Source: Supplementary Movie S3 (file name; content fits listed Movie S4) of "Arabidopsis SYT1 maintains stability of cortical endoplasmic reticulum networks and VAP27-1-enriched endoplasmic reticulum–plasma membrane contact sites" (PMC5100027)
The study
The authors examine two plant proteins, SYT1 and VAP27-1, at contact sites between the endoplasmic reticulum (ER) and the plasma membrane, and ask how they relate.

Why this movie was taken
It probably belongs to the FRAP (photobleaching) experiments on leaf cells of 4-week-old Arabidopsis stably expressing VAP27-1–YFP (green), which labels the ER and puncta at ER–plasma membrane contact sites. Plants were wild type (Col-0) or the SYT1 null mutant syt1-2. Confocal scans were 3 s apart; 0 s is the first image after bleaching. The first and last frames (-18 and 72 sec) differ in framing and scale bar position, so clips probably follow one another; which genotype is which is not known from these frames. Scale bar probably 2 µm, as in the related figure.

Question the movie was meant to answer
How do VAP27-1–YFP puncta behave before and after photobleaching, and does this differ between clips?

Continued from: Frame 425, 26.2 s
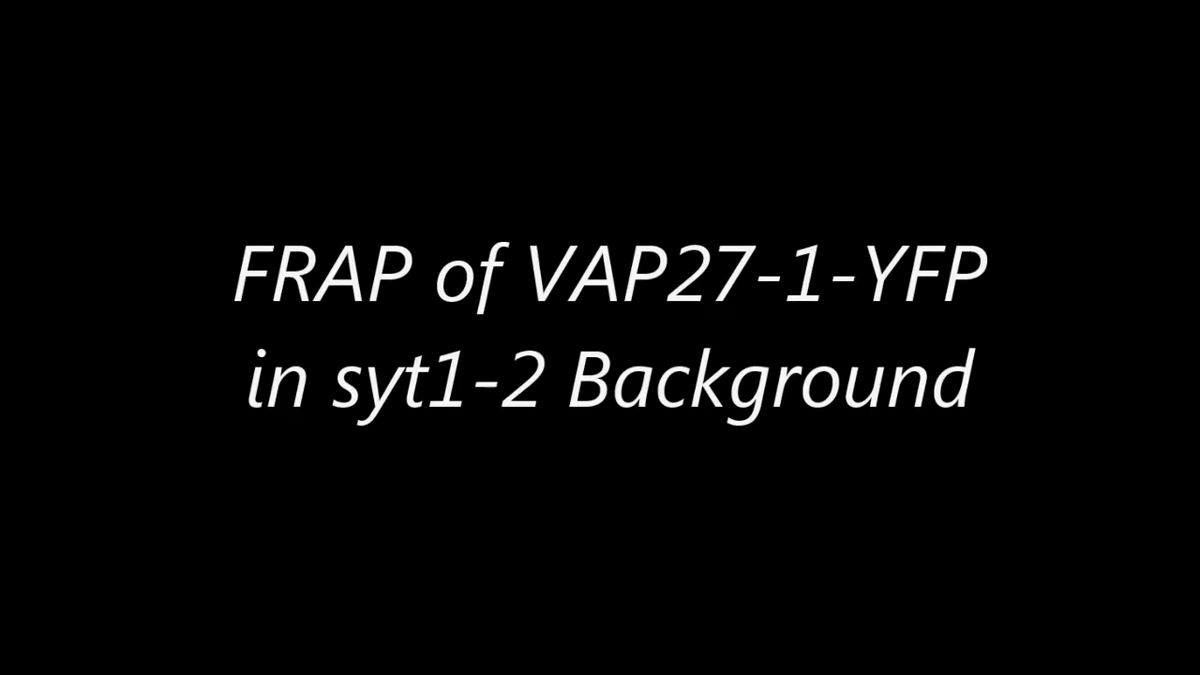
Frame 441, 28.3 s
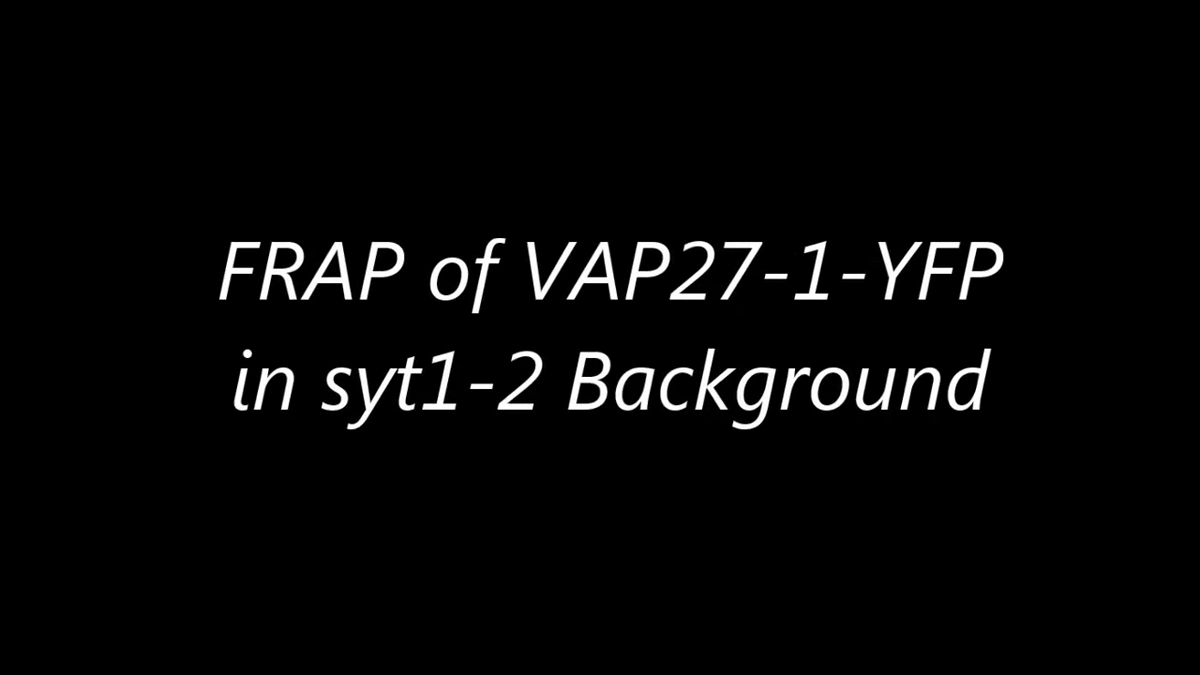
The *syt1-2* cell is still hidden behind the title for its VAP27-1–YFP photobleaching, so this interval gives no evidence on whether contact sites without SYT1 hold VAP27-1 less tightly or sit less steadily on the plasma membrane. The earlier readings of the Col-0 clip are unchanged.

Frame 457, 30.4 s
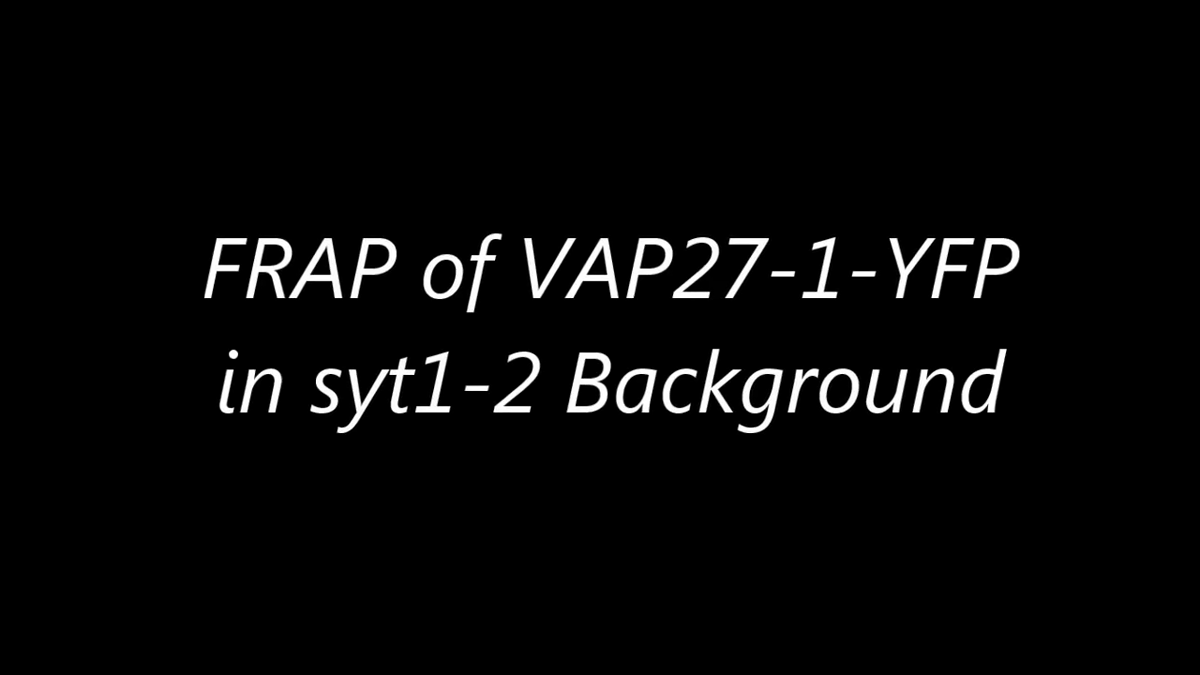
The *syt1-2* cell has yet to appear: the title for its VAP27-1–YFP photobleaching still fills the view, so this interval shows nothing of how VAP27-1 exchanges, or how firmly contact sites hold their place, without SYT1. The earlier readings of the Col-0 clip stand.

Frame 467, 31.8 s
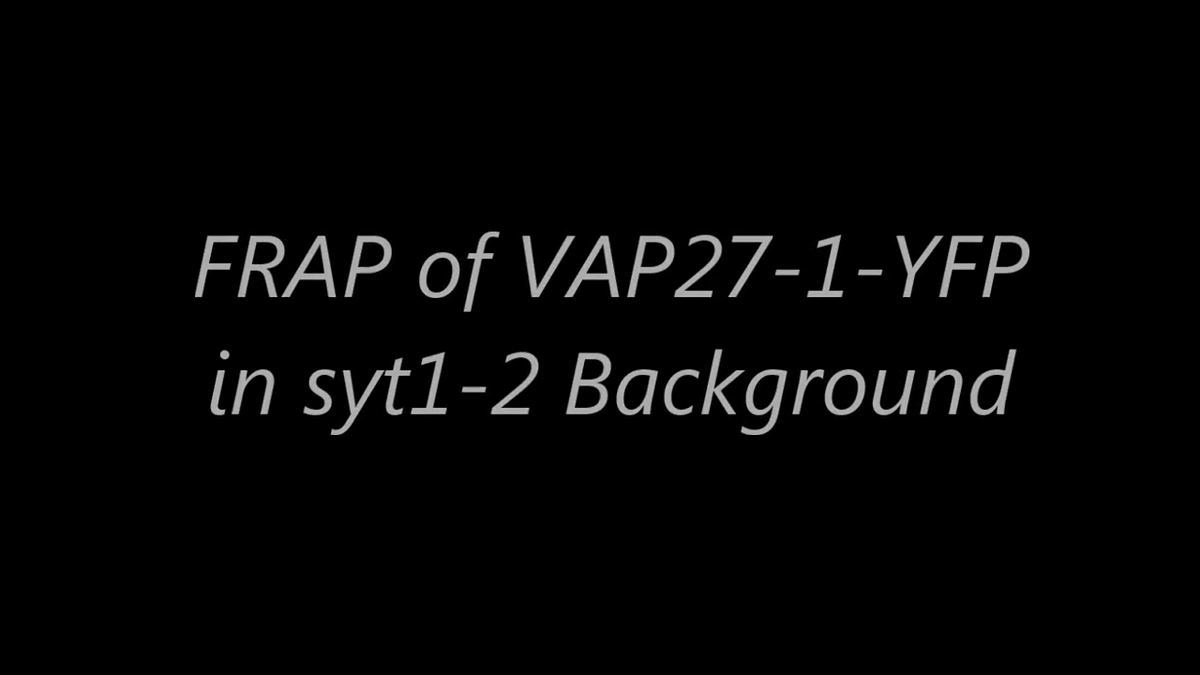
The *syt1-2* cell is still out of view: the title for its VAP27-1–YFP photobleaching is only fading, which is not a loss of reporter signal, so this interval adds nothing on how VAP27-1 exchanges or how steady contact sites are without SYT1. The clip from the mutant probably follows, and the Col-0 baseline stands.

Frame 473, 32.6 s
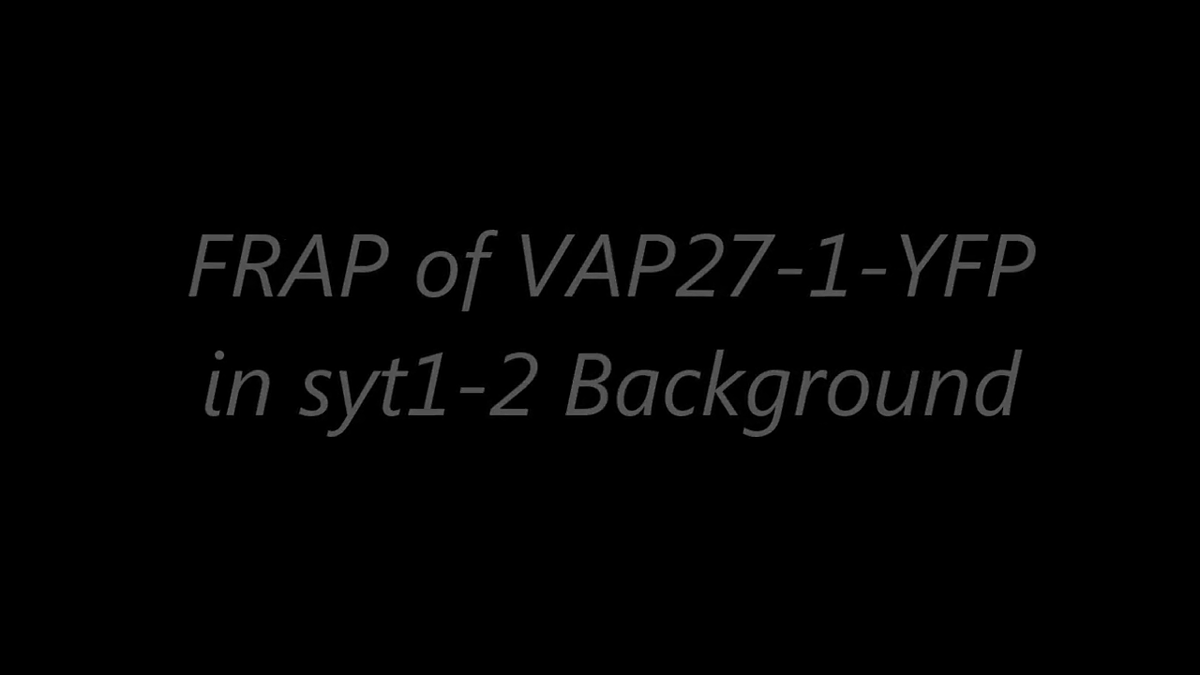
The *syt1-2* cell is still not in view: the title for its VAP27-1–YFP photobleaching has dimmed further without any ER or contact site appearing behind it, so this interval cannot show whether losing SYT1 changes VAP27-1 exchange or the steadiness of the contacts. The Col-0 baseline stands.

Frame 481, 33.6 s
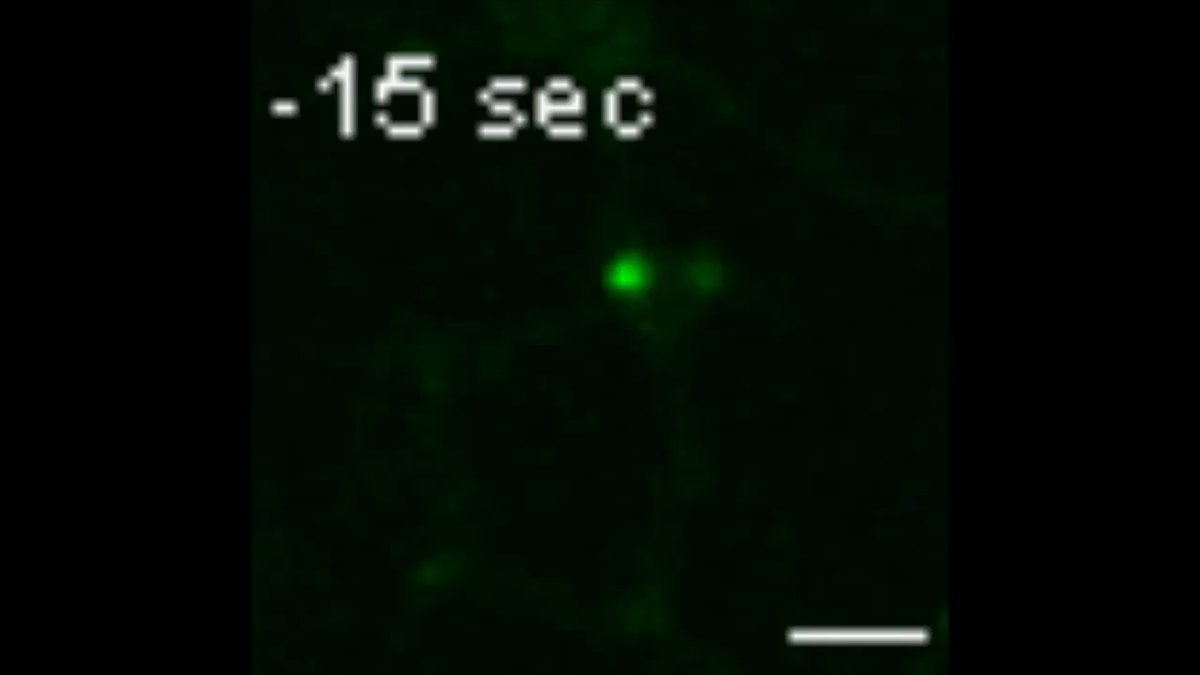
VAP27-1 still gathers into compact puncta in a leaf cell that, going by the title, lacks SYT1, so SYT1 is not strictly required for this enrichment. At -15 s on the new clip's clock, before bleaching, one site is very bright and a dimmer one lies beside it. Both sit near a faint junction of ER tubules, and these outline a loose polygon with weak VAP27-1 accumulations near its lower corners. NET3C, the cytoskeleton or VAP27-1's own interactions could be enough to hold it at such sites.

The wild-type clip had four strong puncta and this field has one, but differences in field, expression, focus and display mean that this is not evidence of fewer contacts. The dim neighbour could be a smaller site, a newly forming one or one slightly out of focus. A single frame cannot show whether the sites drift or exchange VAP27-1 faster; the remaining pre-bleach scans and the recovery must test that.

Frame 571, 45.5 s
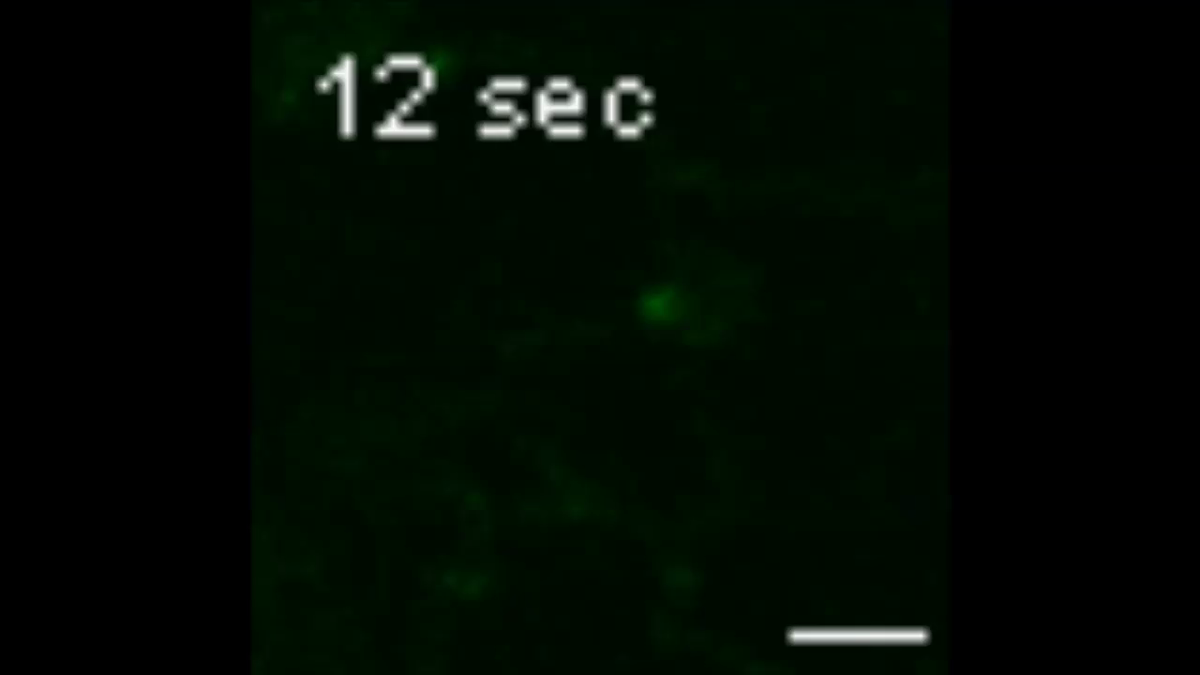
Without SYT1, VAP27-1 still re-enters the bleached contact site. Between -3 and 0 s the bright punctum and its dim neighbour both lose most of their fluorescence. The compact spot that remains holds about a fifth of the main punctum's summed pre-bleach signal at 0 s and about 30% by 12 s, while the neighbour stays a diffuse haze. Unbleached VAP27-1 is therefore arriving, probably through the connected ER. The wild-type site rose from 17% to about 34% over the same 12 s, so this early return is no faster, and no bright unbleached site is here for reference.

Before the bleach, the main punctum held nearly still for 12 s while the tubule joining it rearranged into a longer, straighter strand. In the first image after bleaching the spot lies about 0.4 µm to one side (if the bar is 2 µm); a weak accumulation on the lower ER moves the same way by roughly half to two thirds as much, so field drift explains much of this jump. By 12 s the spot has also moved about 0.4 µm toward the lower ER, a net shift the lower accumulation does not clearly share, so local movement, weaker anchoring or a newly formed focus is possible. The lower tubules form an arch by 6 s that fragments by 12 s, so ER remodelling continues.

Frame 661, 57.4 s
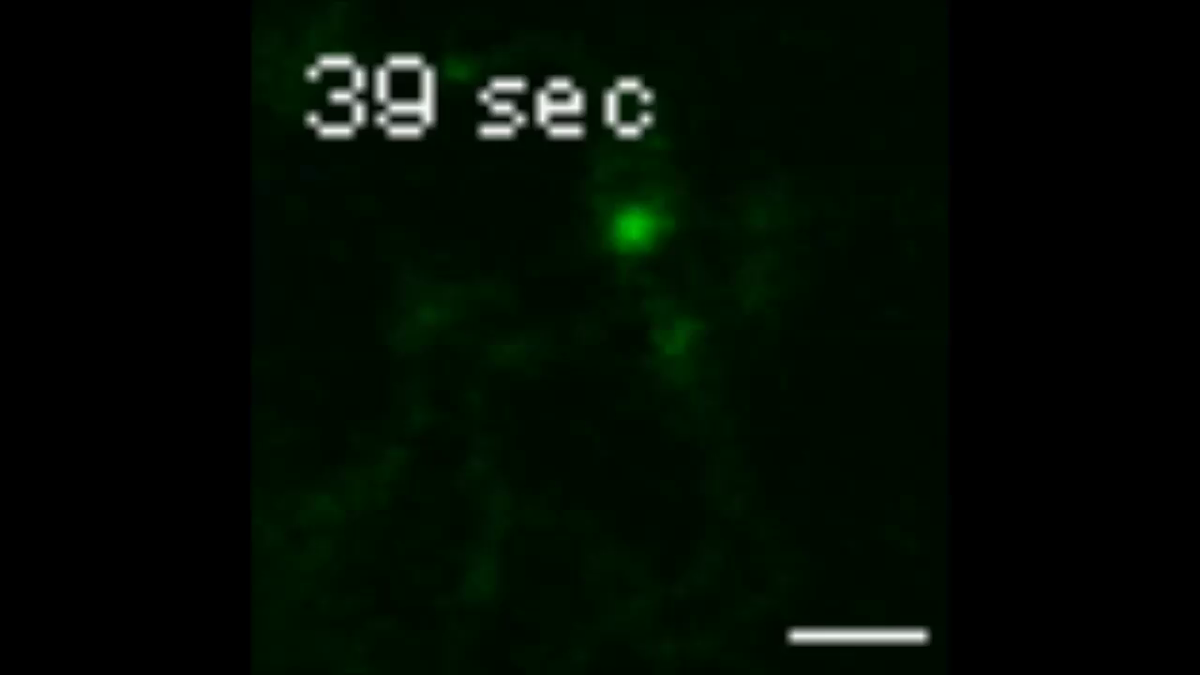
In this *syt1-2* cell, a bright VAP27-1 body sweeps past the bleached contact site while that site recovers little. No compact body is present at 24 or 27 s, when only a ring-like ER patch and a diffuse accumulation lie toward the margin, but one is bright at 30 s, too abrupt for gradual refilling. It travels almost a scale bar by 33 s along a faint strand, continues away from the site until 36 s, then turns back toward it by 39 s, at roughly 0.6, 0.2 and 0.5 µm/s if the bar is 2 µm. Such a track, with a change of direction, makes actin–myosin transport along the ER plausible, although the body may have entered from another focal plane. It could be an unanchored contact or simply a mobile ER accumulation.

The bleached site stays nearly still and dim until 33 s, then shifts by about 0.7 µm by 39 s as the tubules rearrange; the punctum on the lower ER hardly moves in those 6 s, so this is local movement rather than field drift. Its signal creeps from about 30% to 36% of the pre-bleach level between 12 and 39 s, whereas the wild-type site reached nearly half by 39 s. Faster exchange without SYT1 is not supported here, though focus and sparse supply could contribute. The newcomer's brightness should not be counted as recovery.

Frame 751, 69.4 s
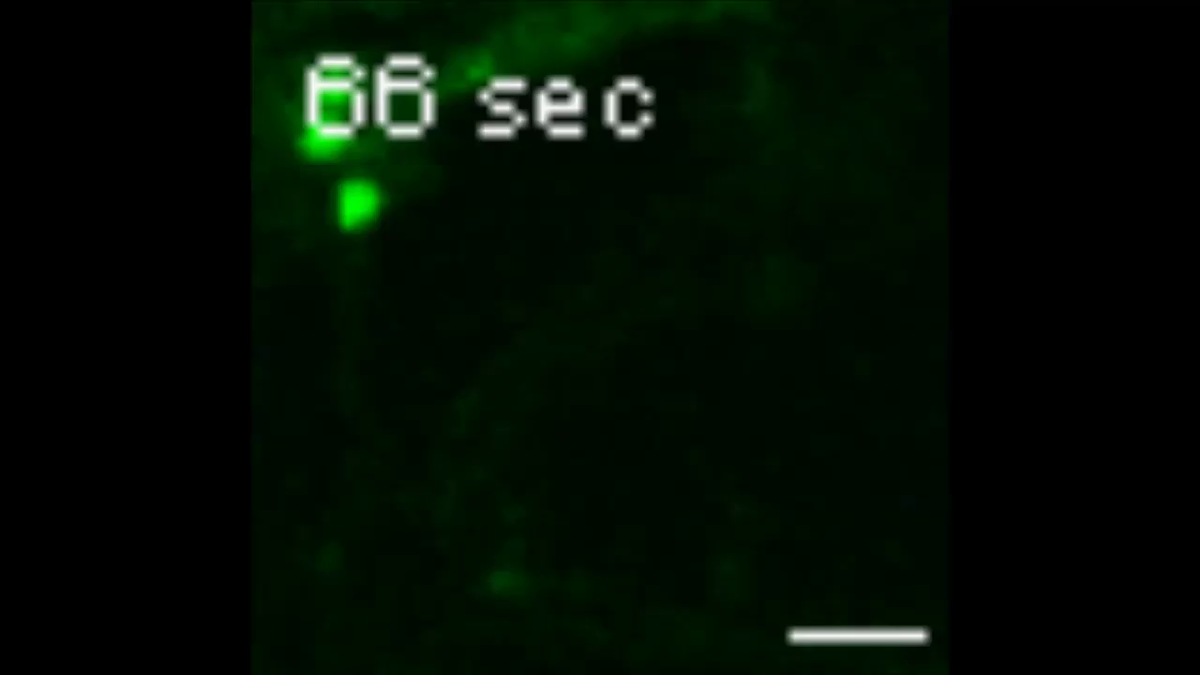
Without SYT1, the bleached contact site does not persist as a recognisable focus while the ER around it reorganises. At 42 s the mobile VAP27-1 body lies where the dim bleached focus had been, which can no longer be told apart, and a second body has appeared nearby. From then on bodies change places too quickly to track: two are present at 42, 45 and 48 s in different positions, one remains at 51 s, and it is gone at 60 s. No distinct punctum marks the bleached area afterwards, so further recovery cannot be read, and the site may have moved, merged with the mobile body, dispersed or left focus.

Meanwhile a broad ER-rich band spreads beside the site from 42 to 48 s and sweeps away toward the upper edge by 66 s, followed from 63 s by two very bright bodies. Actin–myosin streaming probably carries both, although they could be entering the focal plane from deeper cytoplasm.

A faint punctum on the lower ER moves only about 0.25 µm in these 24 s, in step with a weak spot near the opposite edge. The field thus drifts slowly, far too little to explain the lost site, and some sites stay anchored without SYT1. The instability fits weakened ER–plasma membrane tethering, but in another movie of this study, of cells expressing SYT1–GFP, VAP27-1 bodies beside a broad ER strand also appear and leave within seconds while those elsewhere stay put. One cell cannot separate tether loss from such local streaming.

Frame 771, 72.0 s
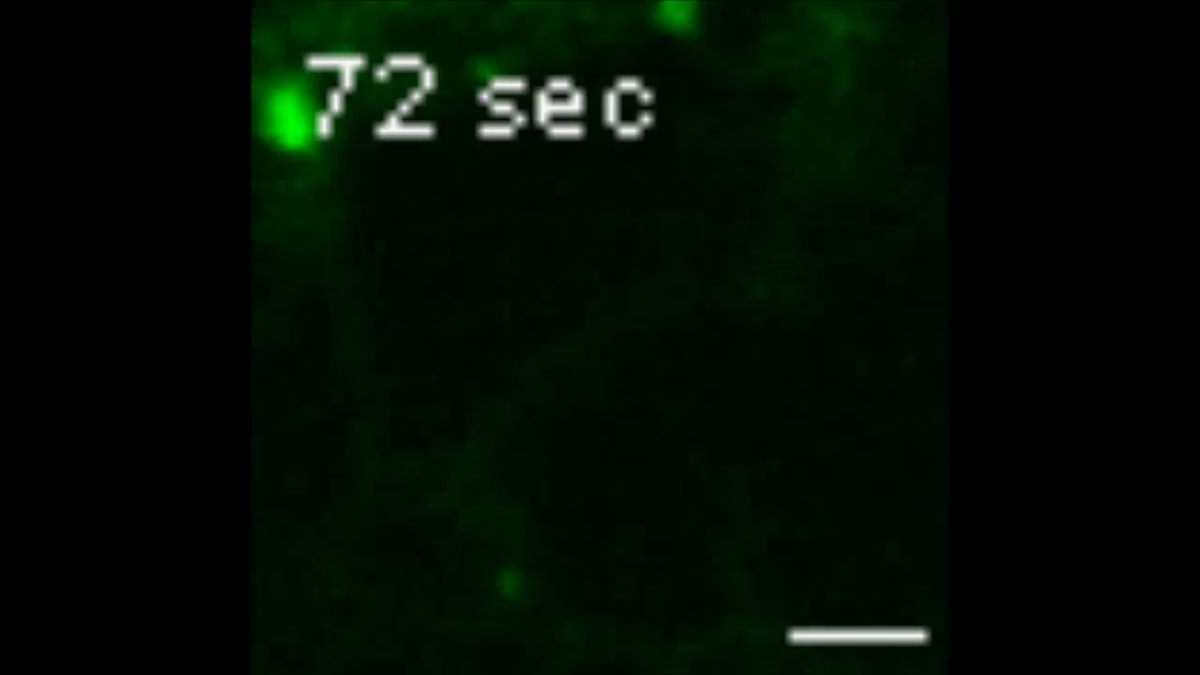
In this *syt1-2* cell, VAP27-1-rich bodies keep moving through the cortex while the bleached contact site stays lost. Two bright bodies lie close together at 66 s. At 69 s one elongated body remains there and another is near the upper edge, over 4 µm from the earlier pair if the bar is 2 µm; if it is one of them, it travelled at about 1.5 µm/s. By 72 s the first probably lies about 1 µm away and the second about 1.5 µm further along, roughly 0.3–0.5 µm/s if identities hold at 3 s sampling. Such speeds fit actin–myosin streaming; in tobacco, Golgi, mitochondria and peroxisomes average 0.6–1.5 µm/s [PMC4591342]. The elongation could be two bodies overlapping or movement during the scan.

No punctum returns in the bleached area, only faint ER strands, so exchange there remains unreadable. The small punctum on the lower ER holds position and becomes more compact, so some contacts persist without SYT1. Compared with the wild-type clip's fixed, refilling sites, this suggests less stable contacts rather than faster exchange. Because VAP27-1 bodies also move beside streaming ER strands in cells that express SYT1–GFP, local streaming or focus could explain it in one cell.

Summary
VAP27-1–YFP, a tail-anchored ER protein, marks faint cortical ER tubules and gathers in puncta at presumed ER–plasma membrane contact sites. Title cards name the two clips Col-0 (wild type) and *syt1-2*. Times below are each clip's own clock.

In the wild-type clip, four puncta stayed almost fixed from -18 to 69 s while thin tubules between them remodelled. One punctum fell to about 17% of its summed signal at 0 s, regained a little under half by 27 s and about 64% by 69 s, roughly 80% if the dimming of its unbleached neighbours is allowed for. It was still rising. Unbleached VAP27-1 probably arrived through connected ER and exchanged with bleached molecules at a site that itself persisted.

In the *syt1-2* clip, VAP27-1 still formed a bright punctum at -15 s. After bleaching, the remaining spot rose only from about 20% at 0 s to 30% at 12 s and 36% at 39 s. A mobile bright body appeared at 30 s, moved past the site, turned back and occupied its place at 42 s. From 60 s no distinct punctum marked the bleached area, and bright bodies moved near the upper edge until 72 s. A small punctum on the lower ER shifted only with a slow field drift of about 1 µm.

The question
Partly. In wild type, puncta hold position before bleaching (-18 to -3 s), and the bleached one refills in place without a plateau (0 to 69 s), so much of its VAP27-1 is exchangeable. In *syt1-2*, the punctum is nearly still before bleaching (-15 to -3 s), recovers weakly (0 to 39 s), then shifts and is lost (39 to 60 s) as mobile bodies pass (30 to 72 s).

The clips therefore differ in how long the bleached contact persists, while faster exchange without SYT1 is not shown. In another movie of the study, of cells expressing SYT1–GFP, VAP27-1 bodies beside a broad ER strand also move within seconds. Streaming, focus and one bleached region per genotype thus prevent attributing the difference to SYT1; tracking and recovery curves from many cells are needed.

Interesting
1. Bright VAP27-1 bodies travel at roughly 0.2–0.6 µm/s in *syt1-2*, perhaps 1.5 µm/s at the end, if the bar is 2 µm. They could be detached contacts, ER accumulations or ER carried with organelles. Movement is fairly certain, identity is not. Image faster with plasma membrane and organelle markers, in both genotypes, with and without latrunculin B.

2. One *syt1-2* punctum moves only with the field while nearby ER reorganises. Contacts may differ in their tethers, with some held by NET3C or the cytoskeleton, or this one may simply lie away from the streaming. Confidence is moderate for the stability, low for the cause. Co-image NET3C and microtubules, and compare *syt1-2* with NET3C-depleted plants.

3. The bleached wild-type site is still refilling after more than a minute, whereas a soluble ER lumen protein recovers with half-times of 0.5–5 s in other plant cells [PMC5853952]. Repeated binding, slower membrane diffusion or limited supply through thin tubules could set the pace. The slow rise is clear, the mechanism uncertain. Vary bleach area, compare a free ER membrane marker, and test VAP27-1 binding mutants.

